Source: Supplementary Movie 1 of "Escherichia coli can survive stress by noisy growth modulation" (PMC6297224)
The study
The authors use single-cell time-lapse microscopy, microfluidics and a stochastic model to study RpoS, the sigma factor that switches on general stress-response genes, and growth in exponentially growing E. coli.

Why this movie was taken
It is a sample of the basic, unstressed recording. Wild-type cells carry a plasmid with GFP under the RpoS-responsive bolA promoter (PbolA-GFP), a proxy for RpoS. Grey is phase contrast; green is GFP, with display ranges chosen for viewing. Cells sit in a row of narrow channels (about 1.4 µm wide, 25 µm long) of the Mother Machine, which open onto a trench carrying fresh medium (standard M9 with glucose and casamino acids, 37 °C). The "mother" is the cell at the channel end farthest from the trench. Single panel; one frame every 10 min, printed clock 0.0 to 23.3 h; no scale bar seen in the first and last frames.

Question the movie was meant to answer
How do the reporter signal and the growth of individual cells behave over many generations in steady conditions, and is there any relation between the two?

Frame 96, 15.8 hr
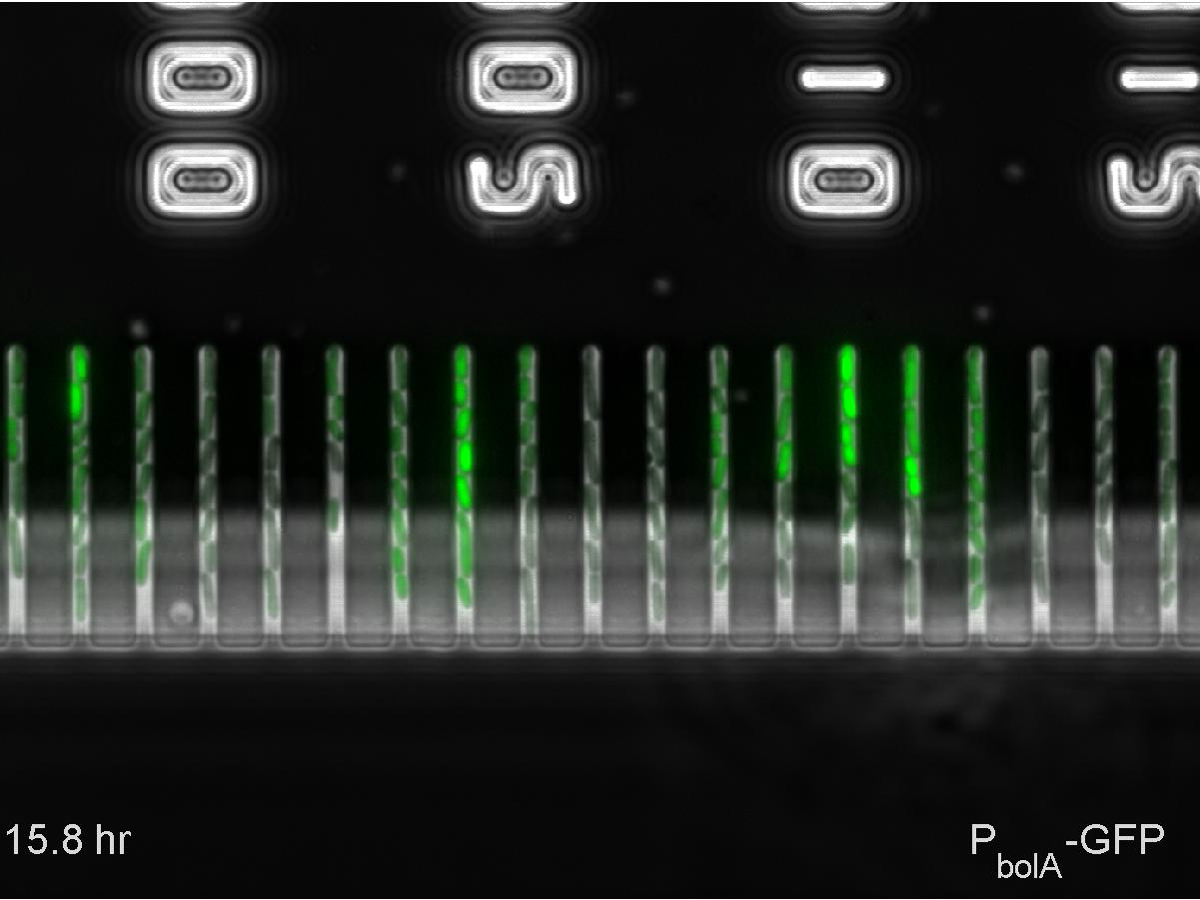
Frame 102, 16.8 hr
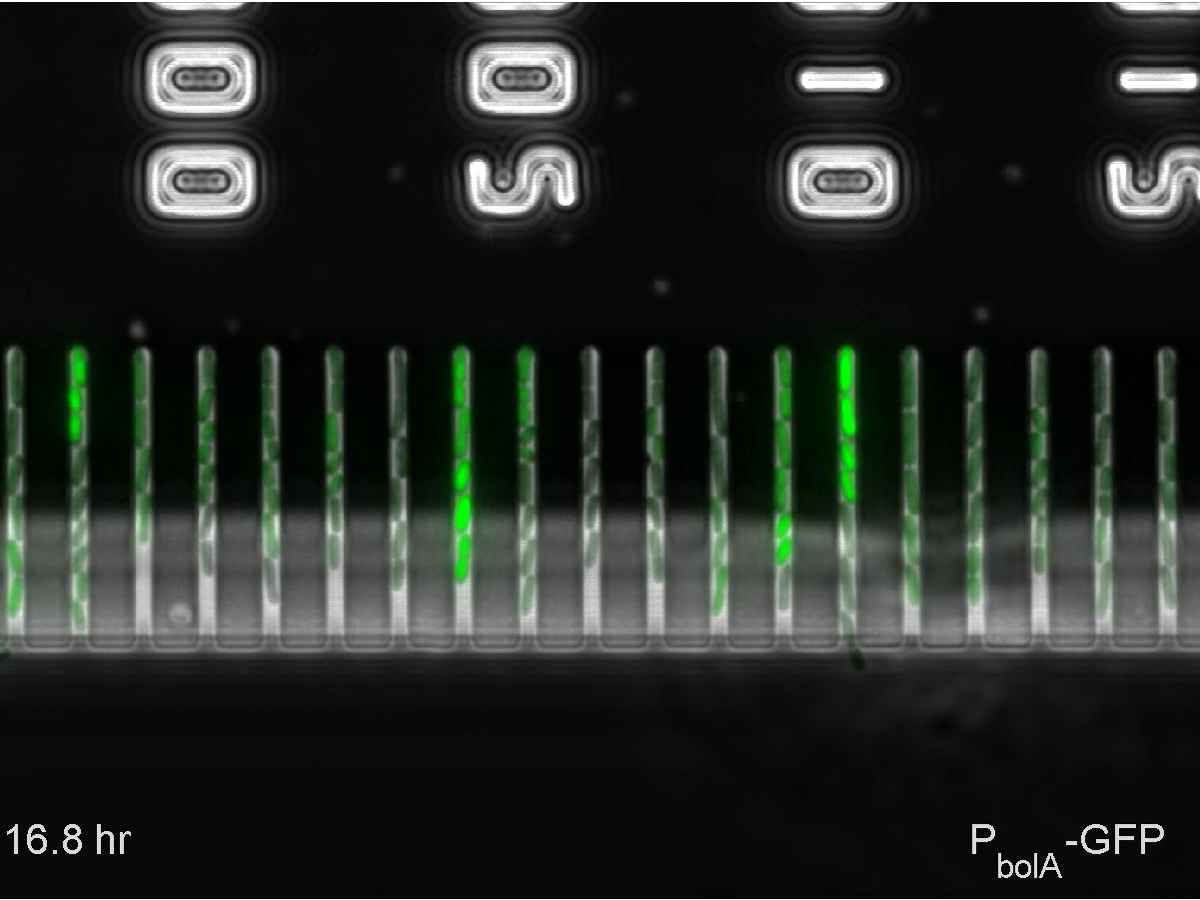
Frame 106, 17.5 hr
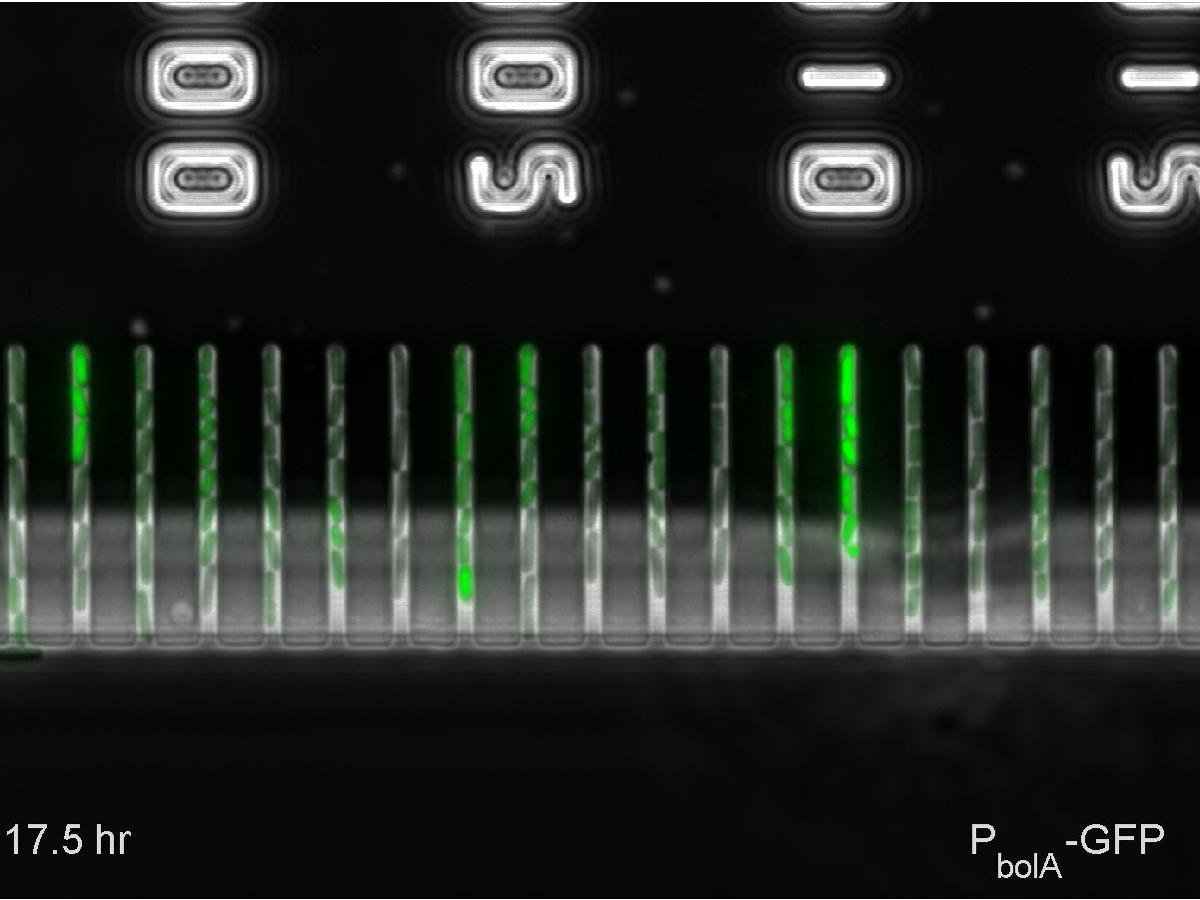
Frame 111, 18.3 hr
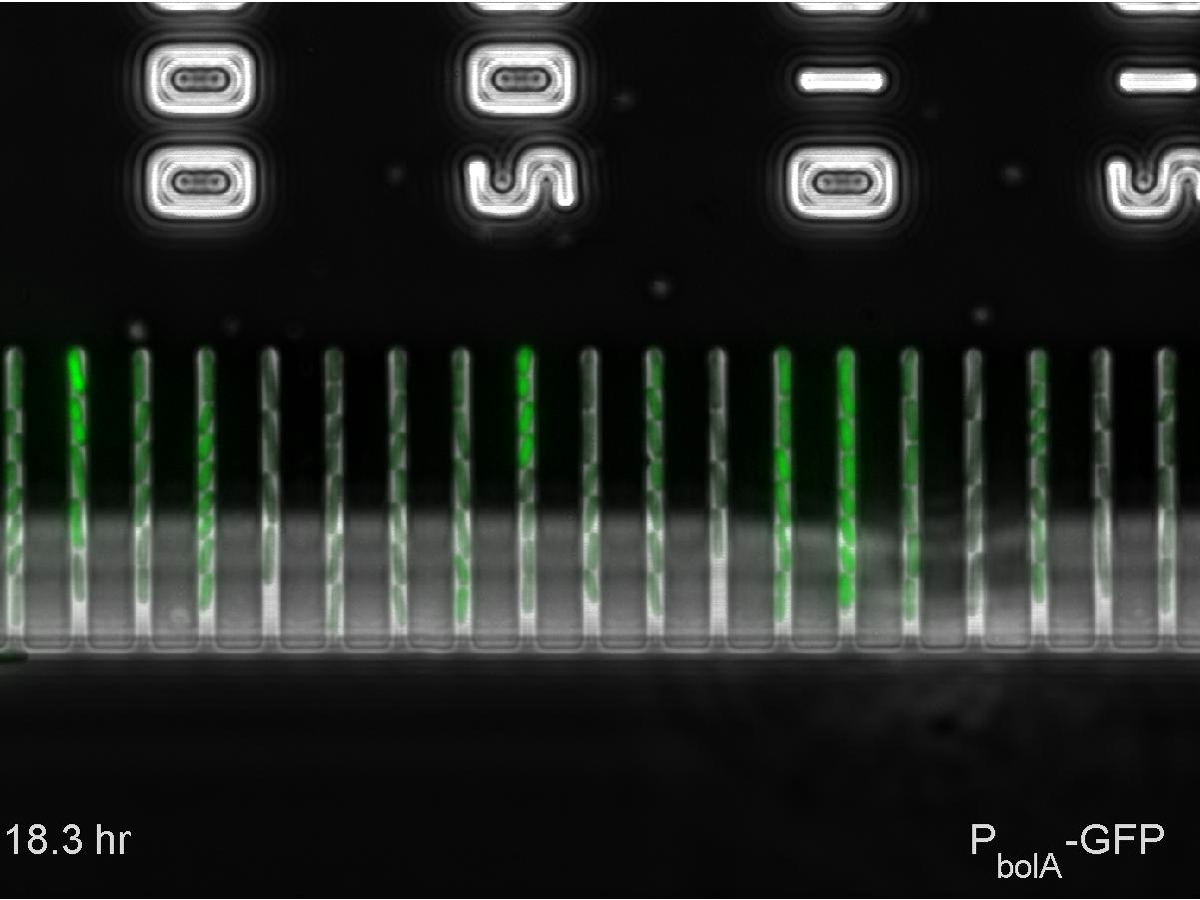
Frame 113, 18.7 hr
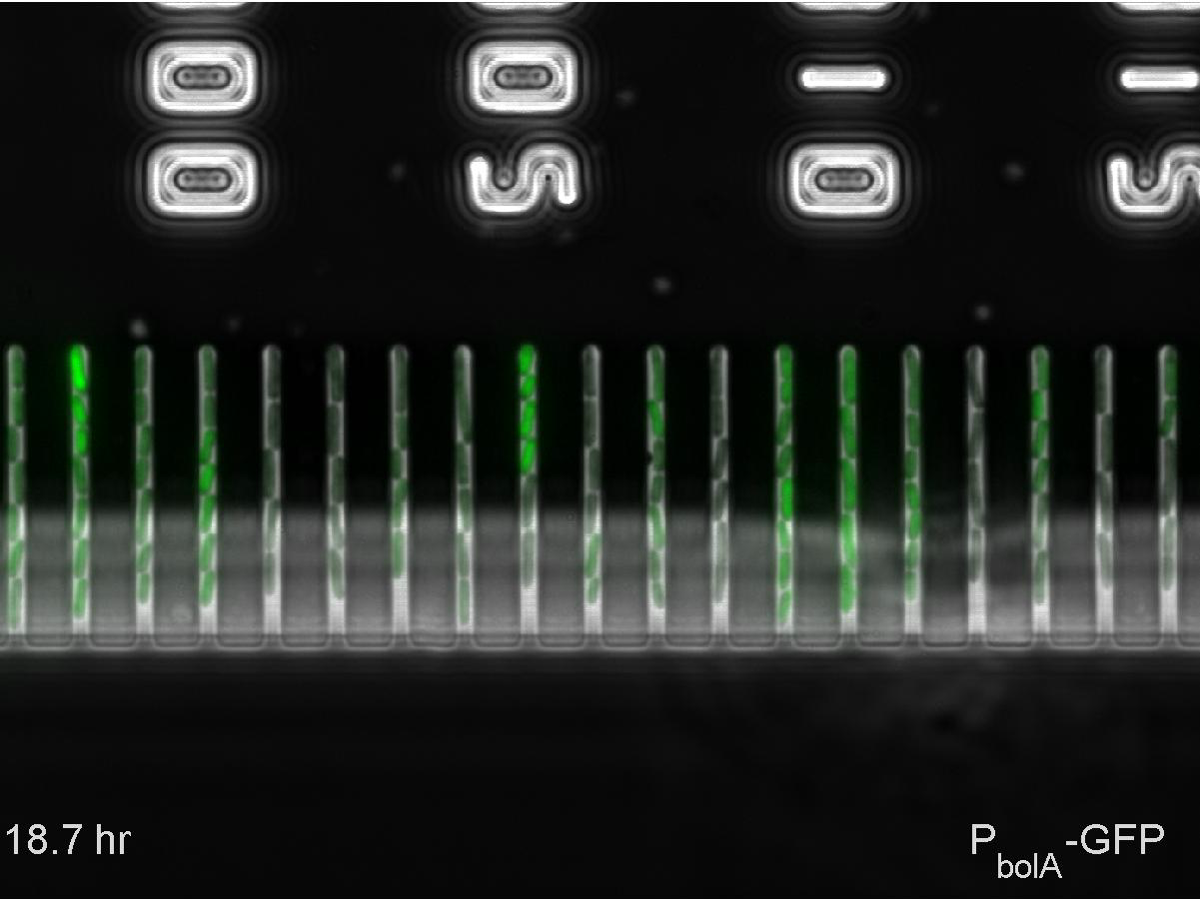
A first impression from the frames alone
Growth recovers well before the reporter falls, then the whole family clears almost together. Seen: the very bright block lengthens by about 30% per hour, then about 40% in 40 min, while still intensely bright. It visibly dims only near 18.3 h and is mostly dim by 19.3 h, mother included, although these cells were separated by earlier divisions. Known: stable GFP is lost mainly by dilution, so its level lags promoter shutoff. Inference: the final fall is steep enough to suggest that synthesis dropped strongly across the family within a short window. Growth may recover first, or an inherited state such as a decaying shared regulator may time the exit in all descendants. Reporter lag and display saturation leave the order open.

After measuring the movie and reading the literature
Bacteria speed up, then dilute their stress signal
In one slow-growing, very bright family of E. coli, growth began to speed up before the stress-reporter glow visibly faded, and the fade, similar in the relatives that could be scored, was no larger than that faster growth would give by diluting a stable fluorescent protein.

What could not be settled comes first. Whether the promoter turned down before or after growth recovered cannot be read from this movie, and whether relatives leave a pulse closer together than unrelated cells was not tested by lineage tracking.

What is seen is one very bright, slow family at the closed end of a channel. Elongation rose from 0.2 per hour to 0.43 per hour between 16.7 and 17.5 h, then to 1.3 per hour by 18.5 h. Visible fading began at 17.7 h, once the display was no longer clipped. The glow beside the channel suggests a 15-20% slip before that. Growth thus led visible fading by up to an hour, but half-way points differ by only about 30 min, and less if the clipped peak is corrected.

The steep fall needs no sudden shutoff. From 17.5 to 18.7 h elongation summed to 1.23 log units and brightness fell by 0.97-1.15. A steady production of 120 units per frame fits until about 18.0 h and 80 until about 18.8 h; about 40 is needed by 19.5 h. Window estimates are erratic, so a quick drop near 17.5-18.2 h is not excluded.

The family did not quite clear as one. Three of four tracked pieces elongated alike, but the outermost showed no elongation with uncertain boundaries, and the third was already dimming while the mother was clipped. Later, all measurable positions matched within about 15%.

In other pulses, half-recovery of growth preceded the half-fall of the reporter in 22 of 23 exits across three movies, a lag that dilution partly forces. The first 15% of the fall, however, came before half-recovery in 15 of 23, tied in 7 and followed in 1. Computed production led growth in Movies 4 and 5 and lagged it in Movie 1. So level lags growth; production order is open. Family clearing was uncommon: outer relatives were still at least 1.3 times brighter in 15 of 22 exits. Neighbouring channels 12-15 also left their pulses within about 3 h, so a local environmental influence remains possible.

The source paper plots growth leading RpoS activity by about 0.5 h and shows a similar trace, without discussing the lead; it proposes dilution. Sister memory is known. Figs 3 and 4 and several supplementary figures stayed unopened when calls ran out.

Verdict: a real event, mostly ordinary dilution. A shared inherited timer is an untested idea from one family, and most counts oppose it.

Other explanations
1. Sharp shared promoter shutoff (about 10%). For: production 27 units/frame at frames 106-110 after 67-148. Against: 60 in the next window; dilution already covers the fall.
2. Inherited timer for the family (about 8%). For: 3 of 4 pieces elongated alike. Against: the fourth did not by its scored boundaries, the third dimmed early, and in 15 of 22 exits outer relatives were >=1.3 times brighter than the mother at her half-fall, >=2 times in 4, including the adjacent family at 2.04.
3. Local or time-varying environment (about 15% as contributor). For: relatives share a channel, and mothers of channels 12-15 (x 787-979) reached half-fall at frames 117, 111, 98, 98, a cluster in neighbouring channels within about 3 h that I did not test against chance. Against: immediate neighbours differ by 6-13 frames, and bright families at x 84 and 532 stayed on.
4. Display clipping (under 5% for the main effect): hides the early slip, but the later fall is unclipped.
5. Field-wide bleaching or focus (under 3%): families at x 84 and 532 stayed bright or rose.
These are not mutually exclusive, so they do not sum to one.

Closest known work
PMC6297224 (opened; source, nearest): same pulses, dilution feedback, plotted growth lead and a GFP trace of the same shape. Left over: how relatives leave a pulse.
PMC7932692 (opened, passages): E. coli sister cells keep similar growth for several generations while protein level diverges within about two cycles; it also stresses differences between traps. Same inheritance and micro-environment issue; no RpoS pulse exit.
PMC10359894 (opened, passages): mar promoter activity alike in contiguous sub-lineages over several generations. Different promoter, induced.
PMC2377270, PMC6192656, PMC10957080 (search abstracts only): GFP dilution by division; model of expression noise, growth and dilution; RpoS recovery after stress in populations.
What is left as new: one family whose scored branches recovered together, without a test against unrelated cells.

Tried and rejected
Core intensity for order of events: clipped to frame 106. Right-side halo before frame 93: neighbour clipped. Near-minus-far halo: spoiled by compression blocks. Production-growth cross-correlation: direction differs between movies, so no order is claimed from it. A 50-150 px family ratio (below 1.2 in about half the exits, more favourable to synchrony) missed the asynchronous neighbour and was replaced by a 50-270 px ratio; the choice matters. Exit scoring searched for growth recovery only up to 6 frames after the half-fall and used growth after that fall as the recovered level, which may favour the lag. Colony movies not segmented.

